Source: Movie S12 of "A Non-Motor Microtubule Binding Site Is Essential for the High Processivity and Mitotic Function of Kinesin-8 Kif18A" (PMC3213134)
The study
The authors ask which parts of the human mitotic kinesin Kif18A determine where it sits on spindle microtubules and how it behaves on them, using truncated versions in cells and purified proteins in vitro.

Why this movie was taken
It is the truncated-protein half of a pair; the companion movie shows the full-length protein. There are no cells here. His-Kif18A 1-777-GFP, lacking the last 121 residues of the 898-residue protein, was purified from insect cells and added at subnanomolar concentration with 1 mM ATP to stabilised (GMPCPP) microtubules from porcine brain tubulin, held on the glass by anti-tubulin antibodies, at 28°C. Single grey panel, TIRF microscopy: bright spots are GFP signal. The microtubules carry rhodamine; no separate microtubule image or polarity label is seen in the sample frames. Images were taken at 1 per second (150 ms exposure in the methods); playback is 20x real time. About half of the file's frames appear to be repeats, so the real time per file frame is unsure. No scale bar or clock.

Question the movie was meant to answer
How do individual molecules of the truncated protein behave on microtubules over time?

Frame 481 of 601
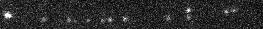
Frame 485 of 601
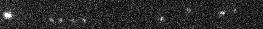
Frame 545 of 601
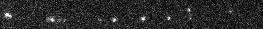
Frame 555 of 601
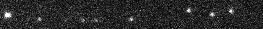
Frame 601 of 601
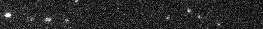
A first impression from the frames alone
The fading mass resolves into two parts, with a lobe on the track side. Seen: the mass is a single round saturated body early on. Late close-ups (frames 498, 545, 549, 583, 601) show a core plus a smaller lobe or spot on its track side, and frames 378 and 412 show a similar extension. Inference: the microtubule tip may lie beside a separate aggregate, and the lobe may be motors that have arrived and paused there. If so, end dwell could be partly readable in the late movie, although the notes call it unanswerable because of saturation. Shape noise from compression and enlargement is a real alternative.

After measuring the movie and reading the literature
Fading end spot hides two steady sources
In the one movie where it could be tested, the saturated glow at the microtubule's plus end proves, as it fades, to be two fixed light sources about 0.3 micrometres apart along the track; the weaker one stays lit throughout, but what it is made of cannot be told.

What could not be tested comes first. There is no rhodamine channel, so the true tip cannot be placed; the full-length movie remains too saturated to serve as a comparison; and too few motors arrive late to measure dwell well.

Tail-less Kif18A walks toward a brilliant spot at the end labelled plus in Fig. 4E. The first reader saw it split, as it fades, into a core and a track-side lobe, and suggested that the lobe might be arriving motors that pause.

The split is real in this one mass. Late averages are stretched along the microtubule while a stationary spot in the same movie stays round. Nine of nine independent blocks after file frame 441 give nearly the same pair of positions, 0.25-0.30 um apart at 5-10 degrees. On held-out images two spots beat an ellipse and a uniform rod in 9 of 9 blocks and a graded rod in 8 of 9, the last by a small margin; about a quarter of single images prefer a one-body shape. The local track slope is 7-9 degrees, although a longer fit gives 4 degrees and passes up to 1.8 px to one side. The early round look is clipping, and the lobe's onset cannot be dated.

The lobe as a readout of dwell is not supported. It is present in 81 of 81 images over about 160 s, with little autocorrelation and modest scatter. At 1-2 motors' worth of light, independently exchanging motors should fluctuate far more; that is an inference and assumes a linear display. Direct evidence is weak: no rise follows the five arrivals inside the lobe window, but power for a 6 s stay is 0.96 only if all five reach the lobe, 0.48 if half do, and low for shorter stays. A lag-0 correlation with the arrival zone may be overlap or transit. Short pauses therefore remain possible; they are not what makes the lobe.

The best reading, about 70%, is a fixed, fading deposit of fluorescent protein along the microtubule end. Bleaching and sticking are inferred. Motors retained for minutes, or an always-full queue, would look the same.

The paper shows the mass only as a white kymograph band, and the passages read do not describe it. The nearest other paper opened, on Xenopus Kif18A, reports tail-dependent tip arrival rather than such a deposit. This is a confirmed but minor structural detail: it cautions against reading end accumulation from the band and says little about how tail-less Kif18A behaves at the tip.

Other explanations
1. Arriving motors that pause for seconds (first reader), about 7%. The decisive test is weak and must be read so: only 5 of my 13 candidate arrivals fall in the lobe window (513, 517, 531, 547, 587). No rise followed them (-10.1; null -14.1 to 12.6), nor the 13 together (-0.6). Power to see a stay of 3 images (about 6 s) is 0.96 if all five reach the lobe but 0.48 if half do; for one image it is 0.34 or less; for half-bright motors 0.5 or less. The stronger objection is that the lobe is never empty, 81/81.
2. Motors held for minutes at, or an always-full queue behind, the true tip, about 18%. Would look static; not excluded.
3. A graded strip instead of two points, a sub-case of the best explanation: loses on held-out data in 8/9 blocks, with CI lower bound only 6.
4. Compression or noise, about 3%: the shape recurs in 9/9 blocks and a stationary spot stays round.
5. Drift or motion blur, about 2%: stationary spot not stretched.

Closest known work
Nearest opened: PMC3213134 (source; passages and figures): same movie as a kymograph, band visible, structure not resolved or discussed.
PMC5399559 (Xenopus Kif18A; passages opened): same kind of assay; tail-less motors reach tips much less often, and the tail is said to enable tip accumulation. The passages read do not describe a static two-part deposit. What is left as new is only that this one mass has two steady parts.
PMC3172727 (Stumpff 2011): tried, not in the open collection.
PMC6028548 (Kif18b end tethering): abstract only; tail-dependent accumulation at growing ends, unlike these stabilised ends.

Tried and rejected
Side preference 81/81 with the core fixed is circular, since the core position came from the two-spot fit; not used as evidence of side. The first arrival detector had too high a threshold and found 0 events. The event test in a check pooled 13 arrivals, 8 of them before the lobe window, and injected motors after all 13; it overstated the power and is replaced by a check. An isolated negative correlation at lag 4 (rho -0.25, p 0.03) is one of ten lags and was not followed up. 'Two diff' fits in early epochs captured the halo. A check failed with a code error. The reading of 1 s per distinct image was replaced by about 2 s from Fig. 4E.

